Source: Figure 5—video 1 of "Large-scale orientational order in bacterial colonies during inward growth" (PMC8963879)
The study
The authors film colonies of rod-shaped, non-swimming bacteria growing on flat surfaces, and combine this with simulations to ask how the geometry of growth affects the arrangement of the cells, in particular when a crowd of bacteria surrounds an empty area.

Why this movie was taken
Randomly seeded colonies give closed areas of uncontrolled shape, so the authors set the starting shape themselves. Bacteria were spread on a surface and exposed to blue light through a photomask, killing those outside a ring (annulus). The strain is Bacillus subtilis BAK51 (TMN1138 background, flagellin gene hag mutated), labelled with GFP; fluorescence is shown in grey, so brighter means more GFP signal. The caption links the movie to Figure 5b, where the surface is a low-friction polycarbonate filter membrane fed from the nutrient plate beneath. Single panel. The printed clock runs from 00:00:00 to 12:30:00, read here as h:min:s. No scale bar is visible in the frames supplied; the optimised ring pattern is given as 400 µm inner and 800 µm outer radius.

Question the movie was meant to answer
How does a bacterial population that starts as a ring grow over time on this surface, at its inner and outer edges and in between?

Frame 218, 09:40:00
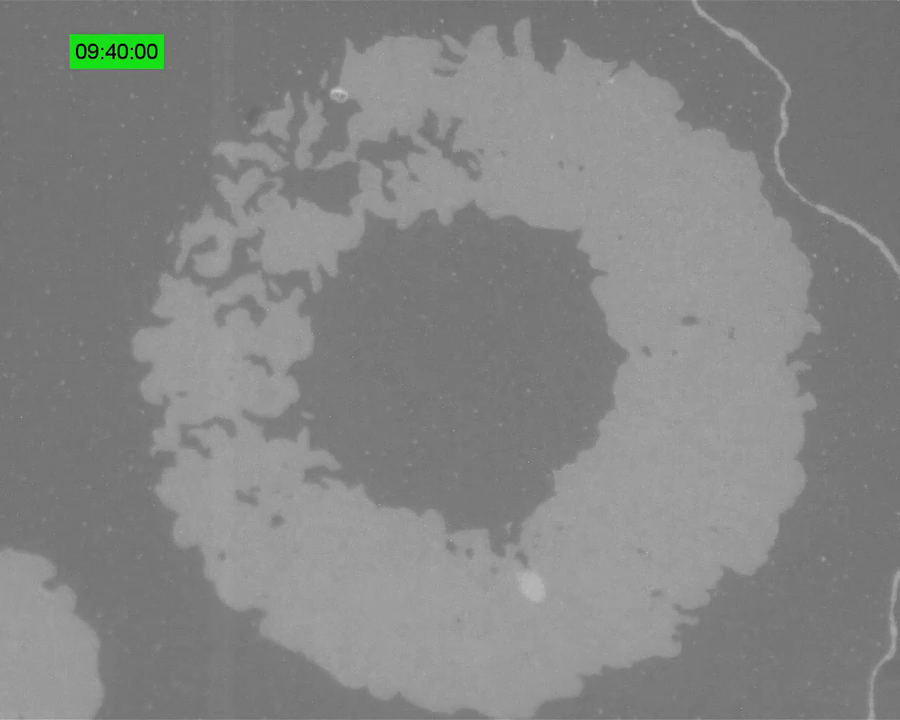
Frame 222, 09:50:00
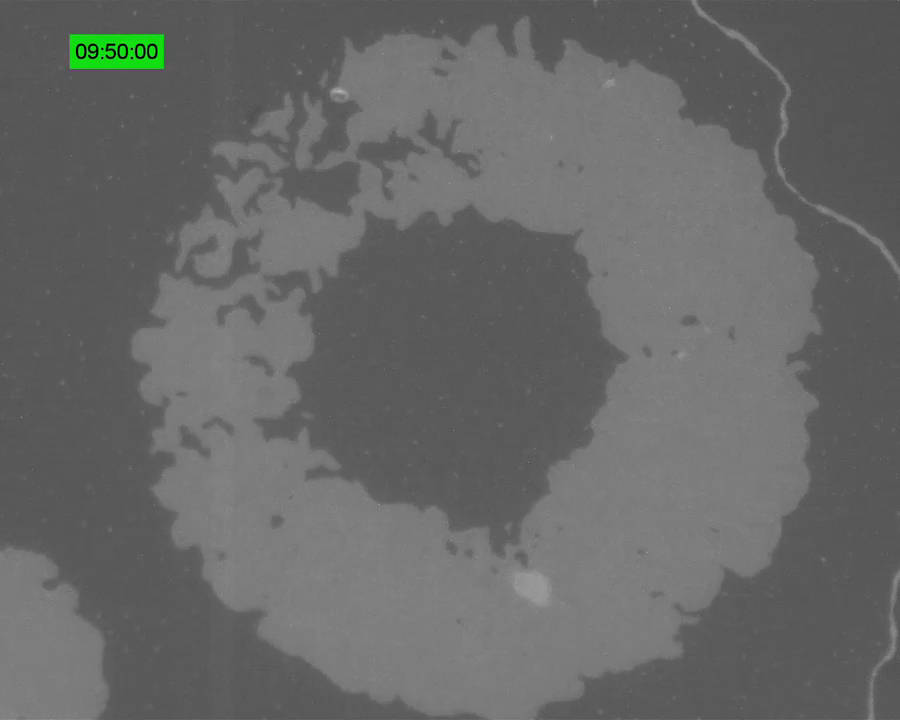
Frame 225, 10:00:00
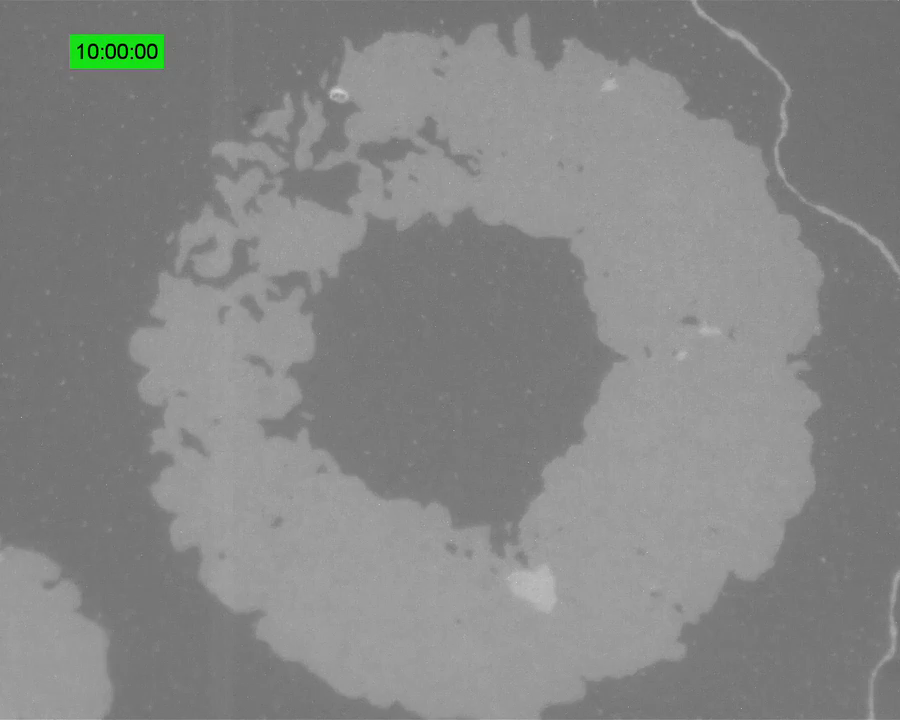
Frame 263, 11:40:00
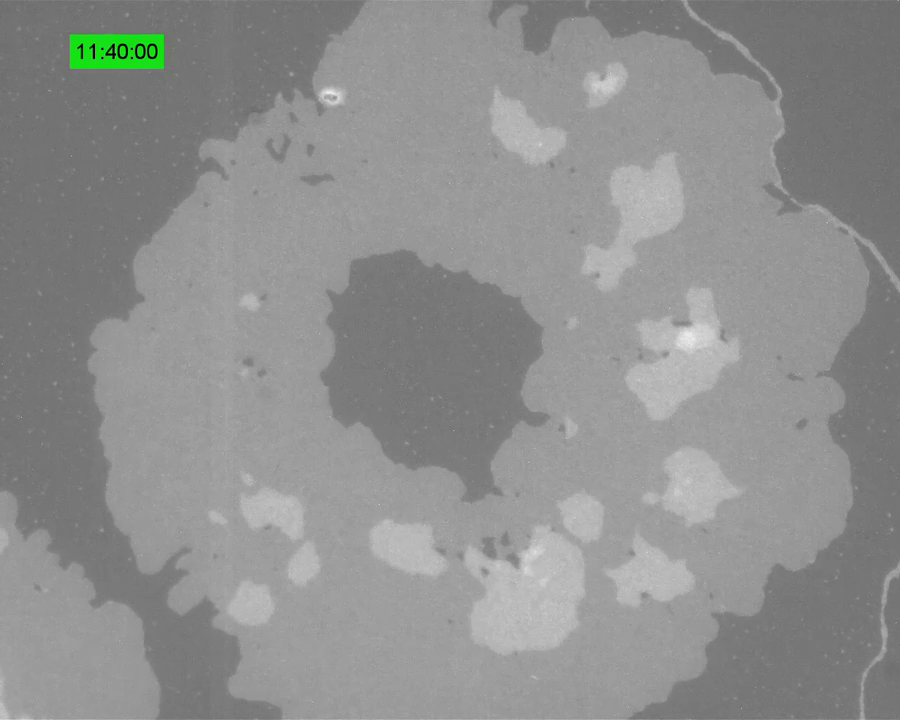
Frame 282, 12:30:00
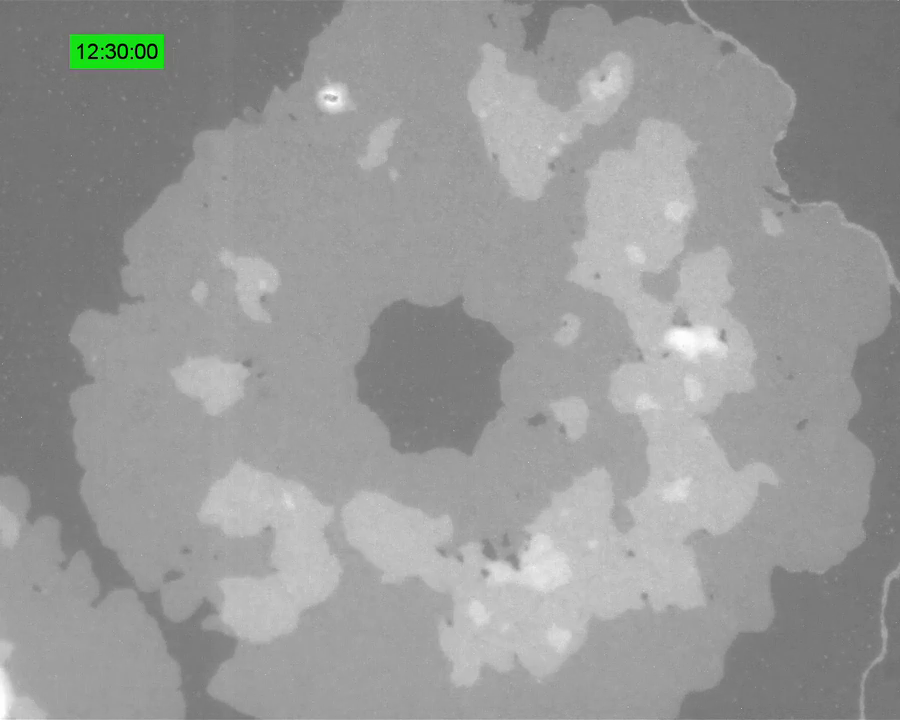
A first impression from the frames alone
The tallest stacks abut membrane that the cells never fill. Seen: two pocket clusters survive for hours inside a packed sheet. Second-layer patches start beside them, and by 12:30 the brightest cores directly touch the pockets. If pockets were ordinary bare membrane, they should relieve crowding, and earlier pockets of similar size did close. Inference: these places resist entry (membrane bump, flaw, debris, trapped fluid) and act as obstacles that compress or disorder the rods beside them, forcing some out of the layer. Alternatives: the pockets contain dead or non-fluorescent cells and are not empty, or they barely move because they lie near the line where inward and outward flow part. That last idea does not explain why they stay open. A surface flaw seeding three-dimensional growth would be a mechanism separate from general crowding.

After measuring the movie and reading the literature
Some bacteria stack beside tiny stuck gaps
In one growing one-cell-thick ring of bacteria, small cell-free gaps stayed fixed to the membrane, and 6 of 15 early second-layer patches began close to such a gap where about 2 would be expected by chance; whether the gaps cause the stacking is untested.

The claim needs four tests. Flow past the pockets in this movie could not be measured, because image correlation locked on to static specks. Whether third-layer growth favours pockets came out negative (27 starts, p=0.49). Cause, and the nature of the pin, could not be tested from the movie. Only proximity of second-layer starts came out in favour.

As the ring of microcolonies merges, gaps close, but some persist as small dark pockets for hours. The first reader saw this correctly. 'Never fill' is too strong, since most keep shrinking, for example from 120 to 10 px.

The pockets hardly move. In 27 tracks the mean radial shift was 1.8 px in the frame of the membrane, where the paper's average velocity profile predicts about 13 px; one track did move as predicted. The high-magnification movie gives direct flow for one pocket: cells above and below it travelled 23-29 px inward while it moved about 7 px down and under 1 px sideways. This favours something tied to the surface, though the sites were ordinary gaps beforehand, with no visible flaw.

Second-layer patches start near pockets more often than expected. Against points matched for frame, ring position and approximate time of confluence, 6 of 15 early starts lay within 15 px, where 1.8 were expected (p=0.003). Nine of 15 were not close, and three lay 63-118 px away. At the two clusters named by the first reader, only one of three founding starts was within 15 px. Starts cluster in space, so the p value is optimistic. In the second movie the one clear extrusion began about 11 um from the pocket, on the side from which cells arrive; that is one event.

The height claim is weaker. The brightest cores lie beside the clusters, but in some of the oldest patches. Age is the simpler explanation.

The paper attributes second layers to stress near the critical radius and shows pockets without comment in the passages read. Four supplements of Fig. 5 were not opened. In Myxococcus, layers and holes are linked to opposite orientation defects. Six searches found no report of pinned gaps beside new layers in a growing bacterial sheet.

I conclude that pinning is well supported in this movie, the association is more likely real than not, and causation is open. Awkward junctions between microcolonies, making both gap and stack, remain a serious rival. Artificial posts compared with matched control sites would decide it.

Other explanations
1. General crowding at mid-ring, pockets irrelevant (30%). For: 9 of 15 starts are not near a pocket, three are 63-118 px away. Against: association survives matching for ring position and approximate confluence age; the sample is small.
2. Common cause (30%): awkward junctions between microcolony fronts leave both a gap and misaligned cells, with no obstacle. For: pockets descend from ordinary gaps and no flaw is visible. Against: a packing fault should travel with the cells, yet 27 tracks are nearly still. Cell orientation cannot be resolved in this movie, so this is untested.
3. Pockets sit where flow is zero (10% as a full account). Against: pockets far from the critical radius are still too, e.g. (811,421) 0.7 px with 27 expected, (790,357) 2.6 with 39 expected, though expected values come from the paper's average; in video 2 the neighbours move.
4. Pockets hold dead or non-fluorescent cells (10%). Most tracked pockets reach a minimum of about 0.3-0.45 on a scale where bare membrane is 0 and monolayer is 1, which blur could explain; not excluded.
5. Tallest because oldest (60% for the height claim). The tallest cores sit in patches born at frames 217-228.
6. Camera dirt or drift: rejected. Pockets shrink, and stay in the membrane frame through an 8 px stage jump.

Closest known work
Nearest paper opened besides the source: PMC11754464 (Myxococcus, passages). Same: particular sites in a rod-cell layer favour new layers, and holes occur. Differs: motile cells, not growing under the test conditions; +1/2 defects favour layers and -1/2 defects favour holes, so the two are tied to different sites.
PMC8963879 (source, opened): second layers attributed to stress near the critical radius; pockets visible, not discussed in passages read.
Not opened, opening text seen only: PMC12106844 and PMC6411370 (E. coli colonies; mechanical constraint drives vertical growth); PMC6533293 (chaining B. subtilis biofilms; localized stress and friction drive buckling); PMC13469578 (holes in MDCK monolayers).
Left as new: small pockets fixed to the membrane in a growing bacterial sheet, with 6 of 15 early second-layer starts close to one. Six searches found no such report; they cover titles and abstracts of open papers only.

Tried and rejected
Main-movie PIV returned zero at every radius because static specks dominate: a failed measurement, not evidence of still cells. First registration lost the stage jump at frames 236-239 and was redone. Automatic births after about frame 258 are contaminated by spots near growing patches and by the border, so the main test stops at frame 250 and excludes borders and the bright speck at (611,80). Third-layer bias toward pockets: tested, not supported. Visible debris at pocket sites before confluence: none seen at this resolution. An earlier draft of this report described PMC6533293 wrongly; corrected here.

